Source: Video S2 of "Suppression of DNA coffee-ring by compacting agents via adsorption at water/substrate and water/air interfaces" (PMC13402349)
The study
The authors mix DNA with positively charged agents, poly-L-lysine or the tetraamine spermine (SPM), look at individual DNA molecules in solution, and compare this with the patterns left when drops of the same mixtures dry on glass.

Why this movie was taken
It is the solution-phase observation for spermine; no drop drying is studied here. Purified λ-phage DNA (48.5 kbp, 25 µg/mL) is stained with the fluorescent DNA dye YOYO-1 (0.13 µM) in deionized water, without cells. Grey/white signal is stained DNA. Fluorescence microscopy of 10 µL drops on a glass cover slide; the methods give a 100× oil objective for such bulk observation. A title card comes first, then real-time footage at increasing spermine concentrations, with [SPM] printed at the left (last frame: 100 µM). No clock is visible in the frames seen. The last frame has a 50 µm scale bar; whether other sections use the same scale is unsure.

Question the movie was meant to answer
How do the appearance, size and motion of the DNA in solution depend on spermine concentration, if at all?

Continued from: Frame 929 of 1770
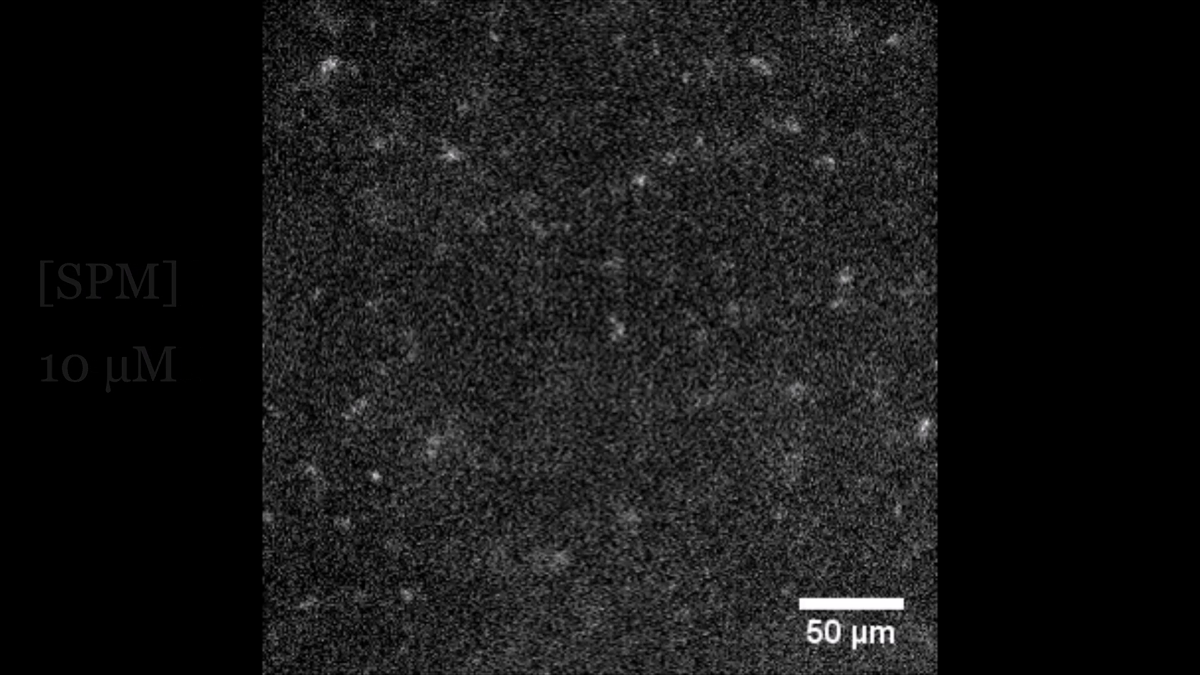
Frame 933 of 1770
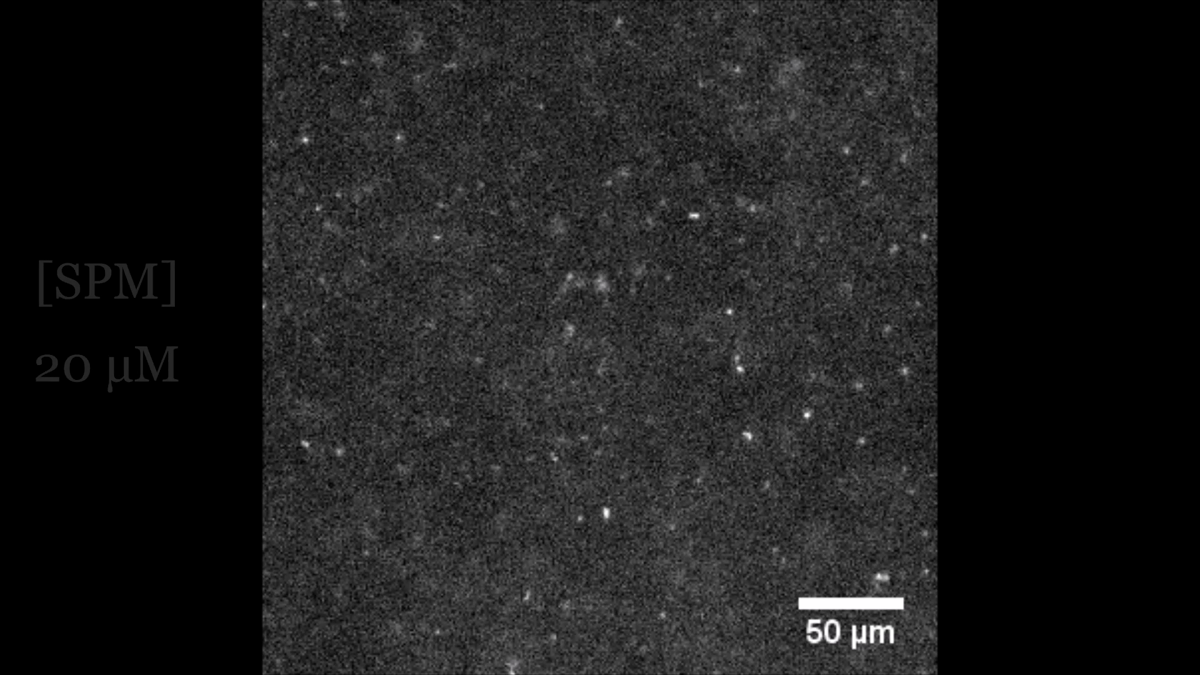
At 20 µM spermine, the DNA probably includes collapsed particles alongside loose coils, the first clear departure from the lower doses. A cut brings in this new mixture, so no chain was seen collapsing. The number of distinct pieces nearly doubles, from about 45–50 to 85–90 per field, and most are small and rounder: their bright parts are typically 4.5 µm long by the scale bar, probably broadened by blur, against 6–7 µm just before. Hazy, lobed clusters remain near the middle.

Fully bound, this spermine would supply 80 µM charge against 76 µM phosphate, enough for segments to attract one another. In other work, long single DNA chains show coil and globule states side by side at intermediate spermine (PMC7956460), which fits this mixture.

Several spots stay compact while shifting only a few micrometres, but one becomes a short bar, perhaps through motion blur or pairing, and a hazy patch changes to a close pair of spots. Sharper focus could exaggerate the contrast; persistence will test for stable collapse.

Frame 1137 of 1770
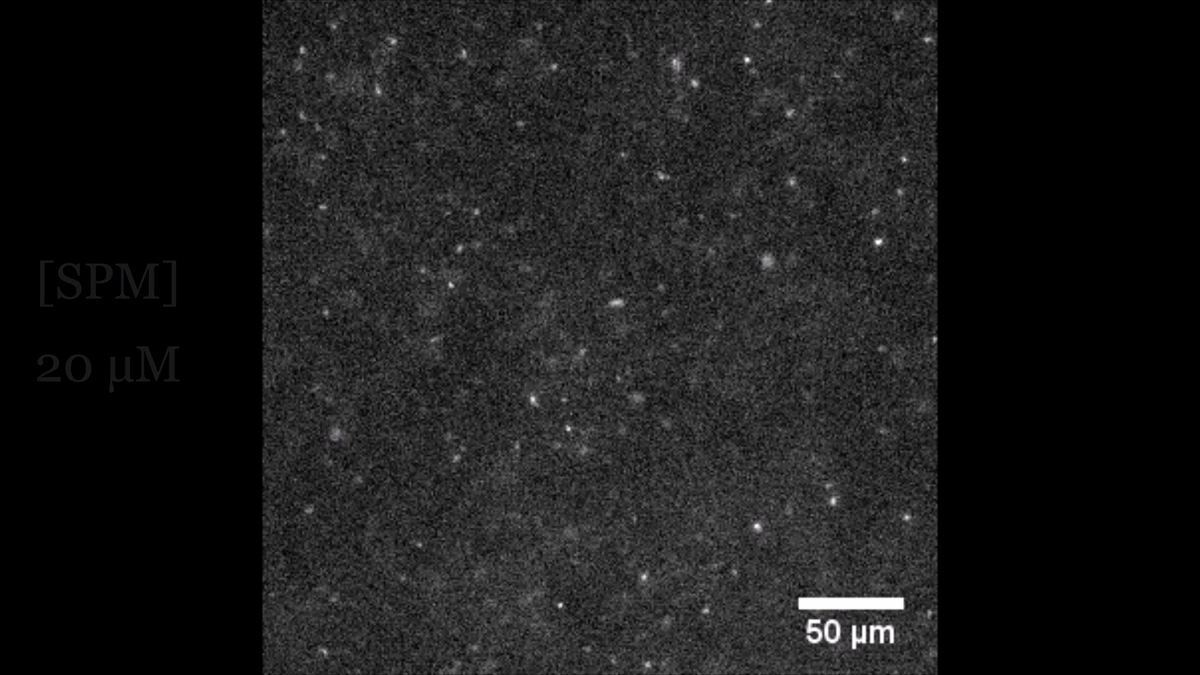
At 20 µM spermine, most distinct pieces of DNA remain compact throughout, which strengthens the case for stable collapse in this mixture. Some 75–90 small spots are present at every moment, with no general return to spread, lobed coils and no growth into large aggregates. They may still be a minority of the DNA, since the diffuse background persists.

Most spots soon leave and are replaced: the pattern loses half its likeness in about 9 frames, against about 30 for the coils. The pattern shows no shared sideways shift, so uniform flow does not explain this. A collapsed chain meets less drag from water and should diffuse out of the thin focal layer sooner; smaller spots also need less movement to lose their pattern.

One unusually bright particle can be followed for the last third of the section. It stays within about 20 µm, alternating between a compact spot and a broader or stretched patch, so this particle is either crossing focus or not firmly collapsed. A few other hazy patches remain, perhaps uncollapsed coils, loose clusters or defocused particles. The last frame still shows this population under a fading 20 µM label.

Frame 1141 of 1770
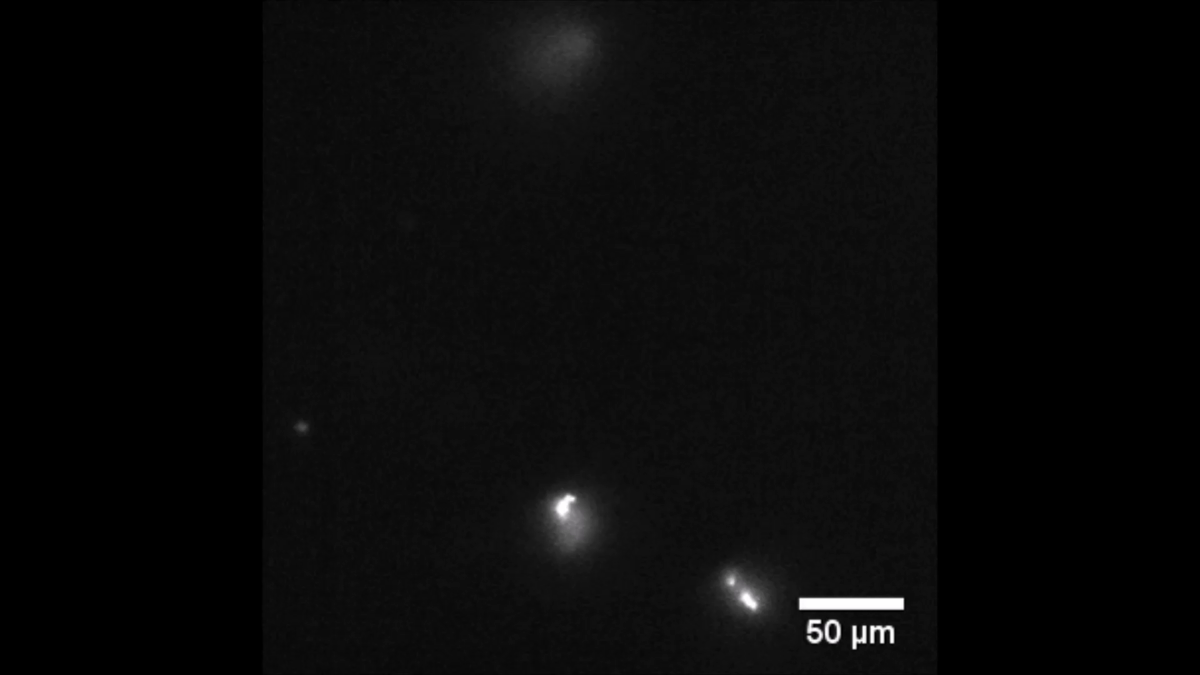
In this new mixture, the DNA has probably gone beyond single-chain collapse to aggregation, many molecules sticking into a few large particles. The dozens of small spots at 20 µM give way in a single cut to two very bright, irregular bodies, a dim spot near the left edge and a broad haze near the top, probably another aggregate out of focus. No chains were seen joining, and the new dose is not yet shown.

If it is higher, spermine would exceed the phosphate charge, so too little repulsion may remain to keep collapsed chains apart. The bright cores are about 13 and 20 µm long by the scale bar, and the longer one has two lobes, which suggests particles stuck together rather than one smooth globule. The dark surroundings fit DNA gathered out of solution, although a display adjusted for such bright objects could hide dim single particles. Motion cannot yet be judged.

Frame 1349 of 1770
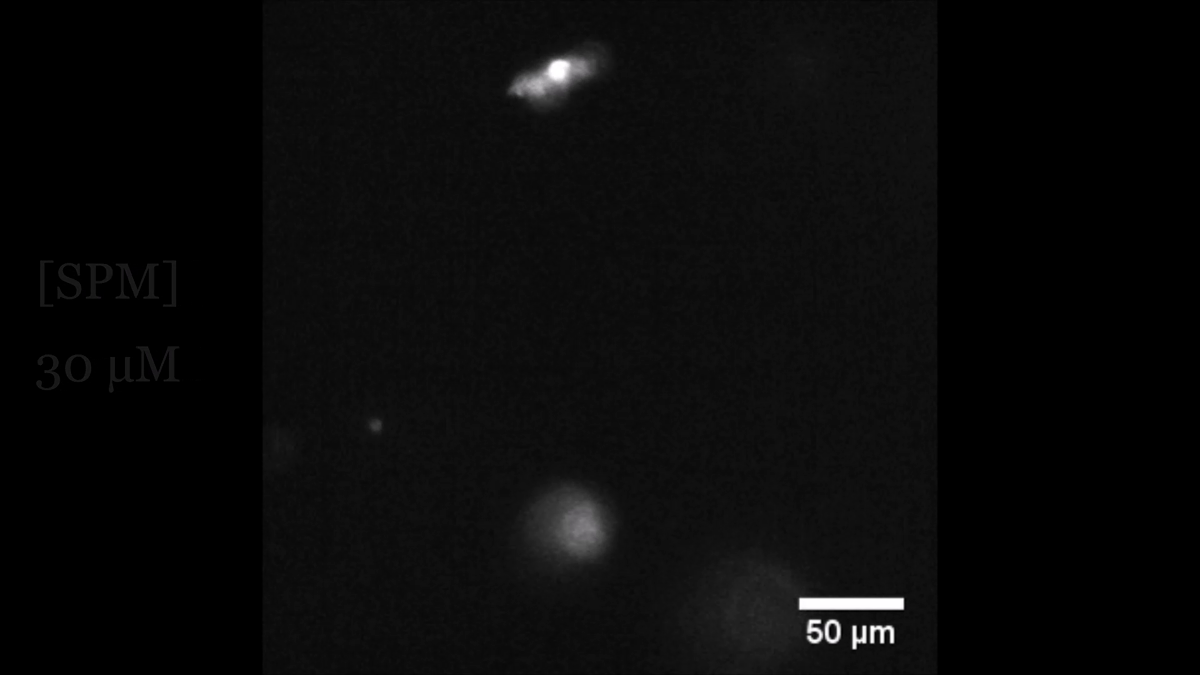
At 30 µM spermine, the dose missing from the last note, most visible DNA is held in a few large aggregates, so attraction now joins many molecules. The hazy body near the top was indeed an aggregate: it comes into focus as a jagged chain of bright knots, about 30–40 µm long by the scale bar, and largely keeps its tilt. Collapsed particles probably stuck where they touched without merging into a smooth globule. The lower-right body swings round by roughly 45° with little change in length, so it turns as one solid piece.

Meanwhile the two lower aggregates sharpen, then blur into discs; their final roundness is defocus, not compaction. Bodies lying at different depths would do this if the focal plane and the liquid shifted past each other once, so separate motions are not needed. Sideways the aggregates sway together, about 10–15 µm one way and up to 20 µm back, which points to flow or stage movement and says little about their drag.

Fully bound, spermine would supply 120 µM charge against 76 µM phosphate, although some probably stays free. A dim small spot moves in and out of focus several times while the aggregates do not, as expected for a small diffusing globule or cluster left unjoined.

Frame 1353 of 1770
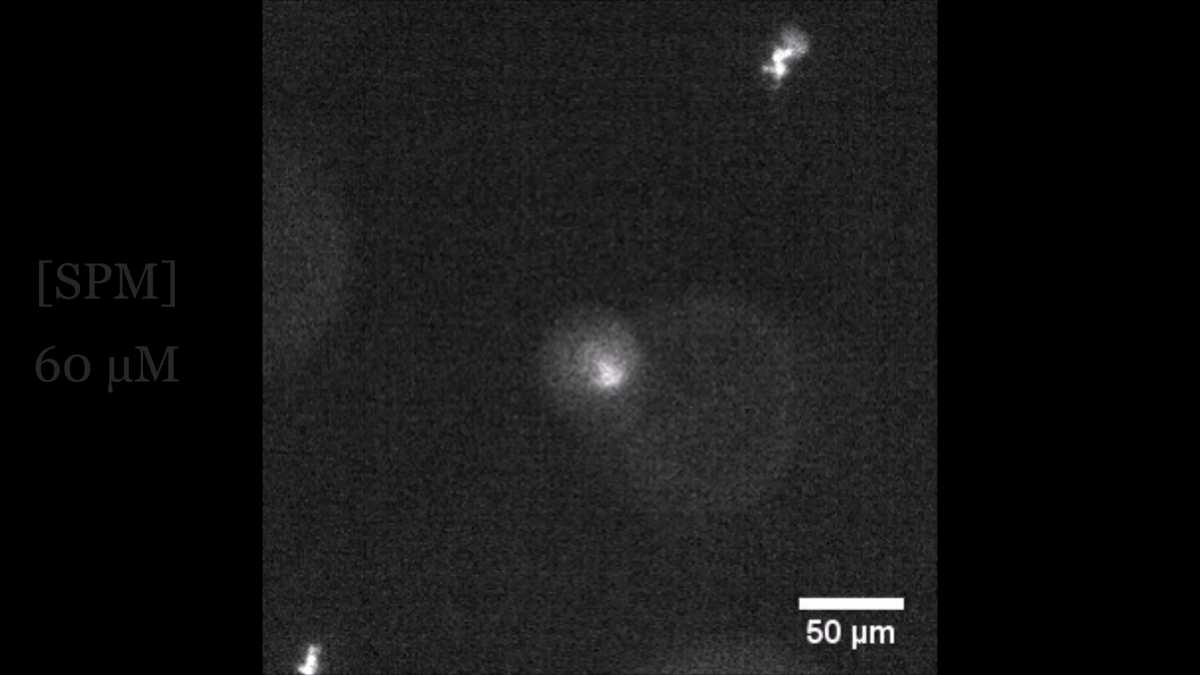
At 60 µM spermine, the DNA is still gathered into a few large aggregates, so doubling the dose has neither redispersed it nor clearly changed its organisation. A cut brings in this new mixture, meaning these are not the 30 µM aggregates growing or shrinking. The one sharp, complete body, at the upper right, is a jagged cluster of knots roughly 25–35 µm long by the scale bar, again suggesting that condensed particles stuck together without fusing. The central body is partly out of focus, and the large faint discs are probably defocused aggregates at other depths, not swollen coils.

Fully bound, spermine would supply 240 µM charge against 76 µM phosphate, so much of it probably remains free. In other work, excess spermine can redissolve DNA, but usually at far higher, millimolar doses. No small single spots are evident, which fits more complete aggregation, though the stronger background noise could hide them. The aggregates shift only a few micrometres in these frames, too brief for judging mobility.

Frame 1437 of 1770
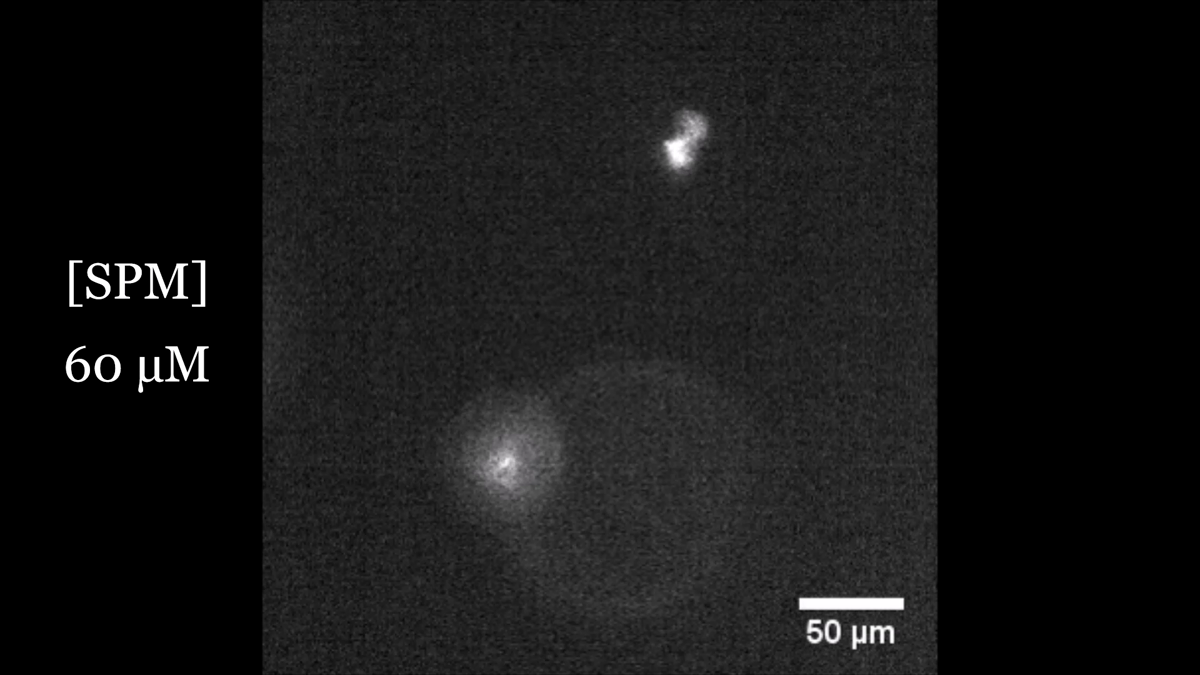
At 60 µM spermine, the DNA aggregates behave as cohesive bodies that the liquid can carry without pulling apart. The upper and central bodies first shift together by roughly 10–15 µm by the scale bar, up and to the left, while a third slips out at the lower left. They then reverse their vertical direction together and travel roughly 65 µm down and to the left, the large faint disc with them. Independent thermal motion would not line up or turn like this, so flow in the drop is the likely cause, although a stage shift could look the same. Their mobility therefore says little about aggregate size or drag.

The upper aggregate keeps its two lobes, one dimmer than the other, throughout the trip; its smoother outline probably reflects slight tumbling or defocus. Unlike the loose coils, which remodelled while staying in place, it moves while largely keeping its form, as expected if spermine holds its segments and neighbouring chains together. The central body's core shifts slightly within its blurred halo, perhaps by rotation. No particles visibly join or separate, and no loose coils reappear.

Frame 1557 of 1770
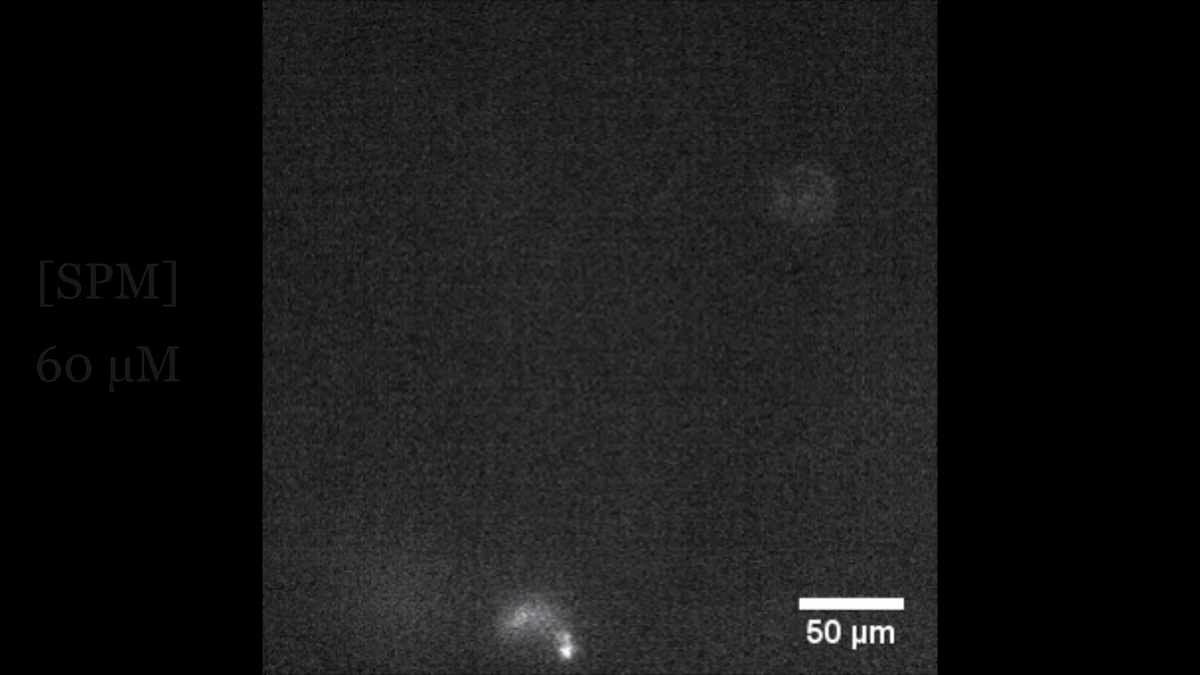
The 60 µM DNA aggregates pass through the focal layer one after another, revealing several rough, branched bodies at different depths. The upper one sharpens first into a knot with a curved arm, then blurs away. The left one sheds its halo to show jagged branches, and last, the huge faint ring beside it shrinks into a bright crescent about 40 µm long by the scale bar. This supports the earlier reading of the faint discs as defocused aggregates; their shrinkage is not DNA compacting.

In the crescent, the arc is sharp first and the tail later, so this aggregate probably extends in depth. Such open shapes fit condensed DNA that sticks on contact without rounding up, presumably because spermine bridges keep chains from rearranging.

All three drift together roughly 60 µm further, so flow still explains the sideways motion, and another faint disc appears at the upper right. In depth, the bodies go from ring-edged disc to sharp to soft haze, whereas at 30 µM they went from haze to sharp to disc. The passage therefore probably runs the opposite way here, so settling alone cannot explain both; flow or refocusing is likelier. None visibly joins another or breaks up.

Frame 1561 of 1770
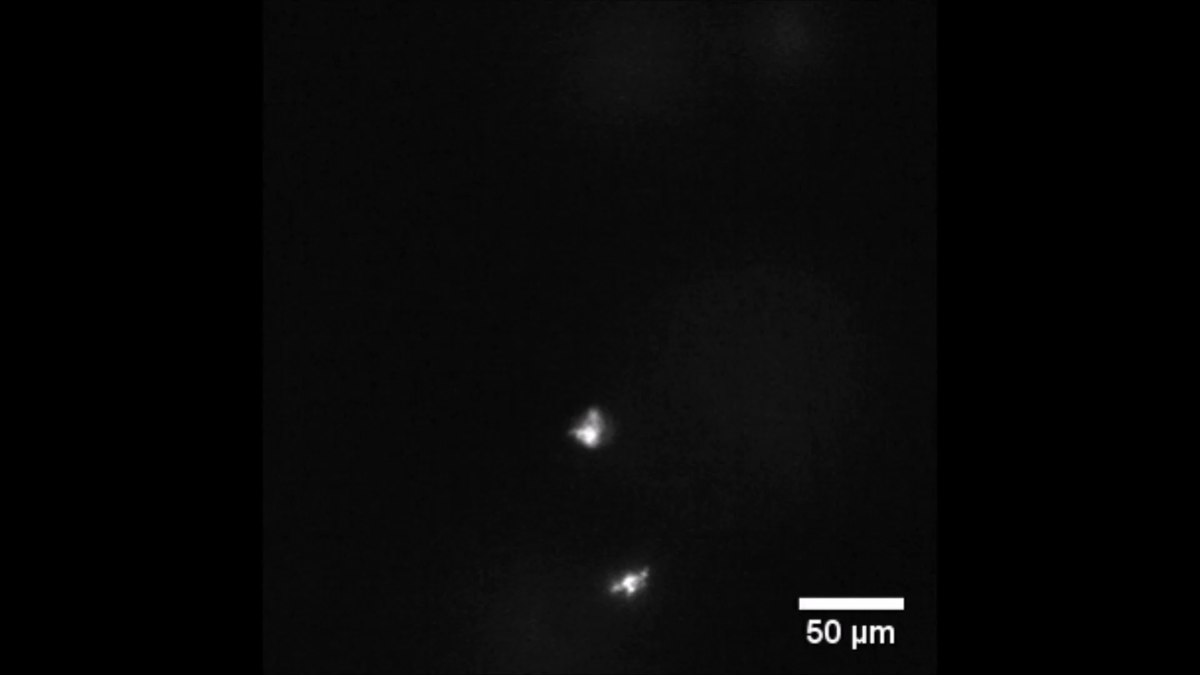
The DNA remains gathered into a few large aggregates in what is probably the 100 µM mixture, the last dose in the series, so more spermine has not visibly released it. Every body is replaced at once as the 60 µM label disappears, so this is a cut and not a response of the earlier aggregates. The new label is not yet shown.

Two aggregates are sharp, one a lobed clump and the other a knot with short, jagged arms, each about 20 µm long by the scale bar. Their rough outlines again suggest condensed DNA that stuck without fusing. They look smaller than the 25–40 µm bodies at 60 µM, but two particles cannot establish a dose effect. Very faint, wide discs are probably aggregates at other depths.

Fully bound, 100 µM spermine would supply about five times the phosphate charge, so most is probably free. No loose coils are visible, although the bright bodies could make dim DNA hard to see.

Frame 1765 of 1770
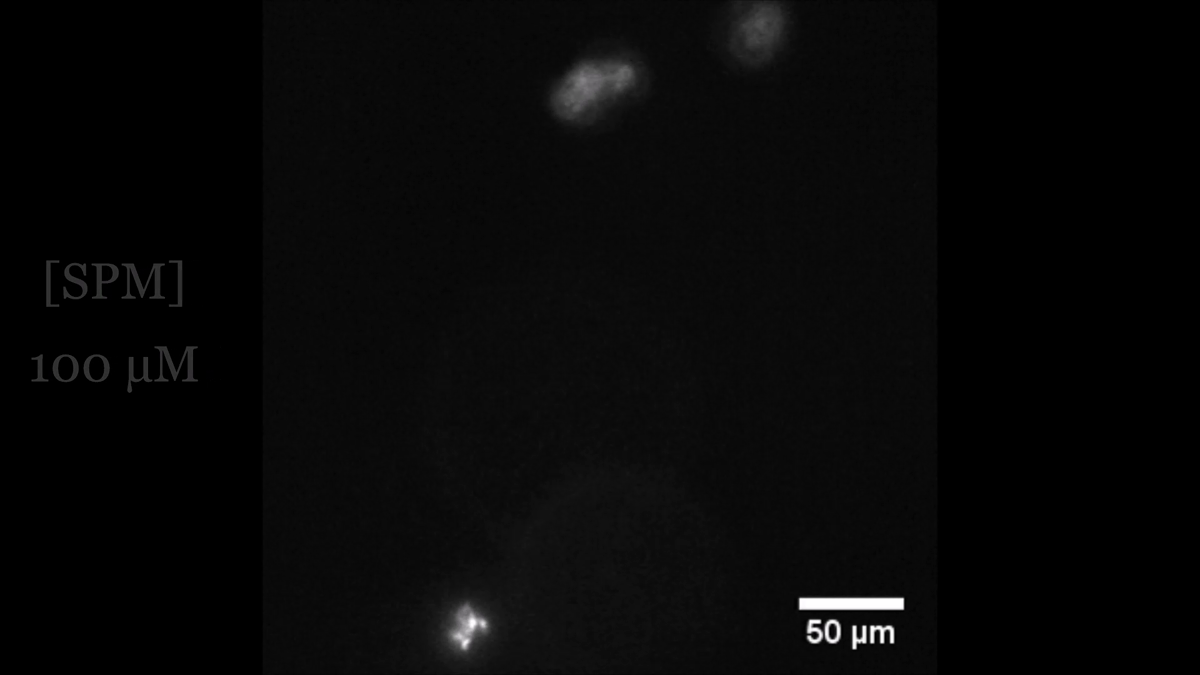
At 100 µM spermine, now confirmed by the label, the DNA remains in rough, cohesive aggregates, so even this excess has not visibly redispersed it. The two sharp bodies from frame 1561 widen into faint discs. The upper-right body then sharpens into a few bright knots, followed by a branched chain beside it and finally a knotted cluster at the lower left. Aggregates at different depths are thus crossing the focal plane, rather than unfolding or forming. They go from haze to sharp to disc, the same order as at 30 µM and the reverse of 60 µM; settling should always run one way, so flow or refocusing must contribute to at least one of these passages. The three later bodies also drift sideways together over a few tens of micrometres at the end, consistent with flow.

The chain measures roughly 35 µm by the scale bar, so aggregates here are not consistently smaller than at 60 µM, as frame 1561 hinted. It changes tilt but stays connected, probably held by spermine-mediated attraction. Across the series, DNA goes from fluctuating coils up to 10 µM, to mostly compact particles at 20 µM, to large aggregates from 30 µM.

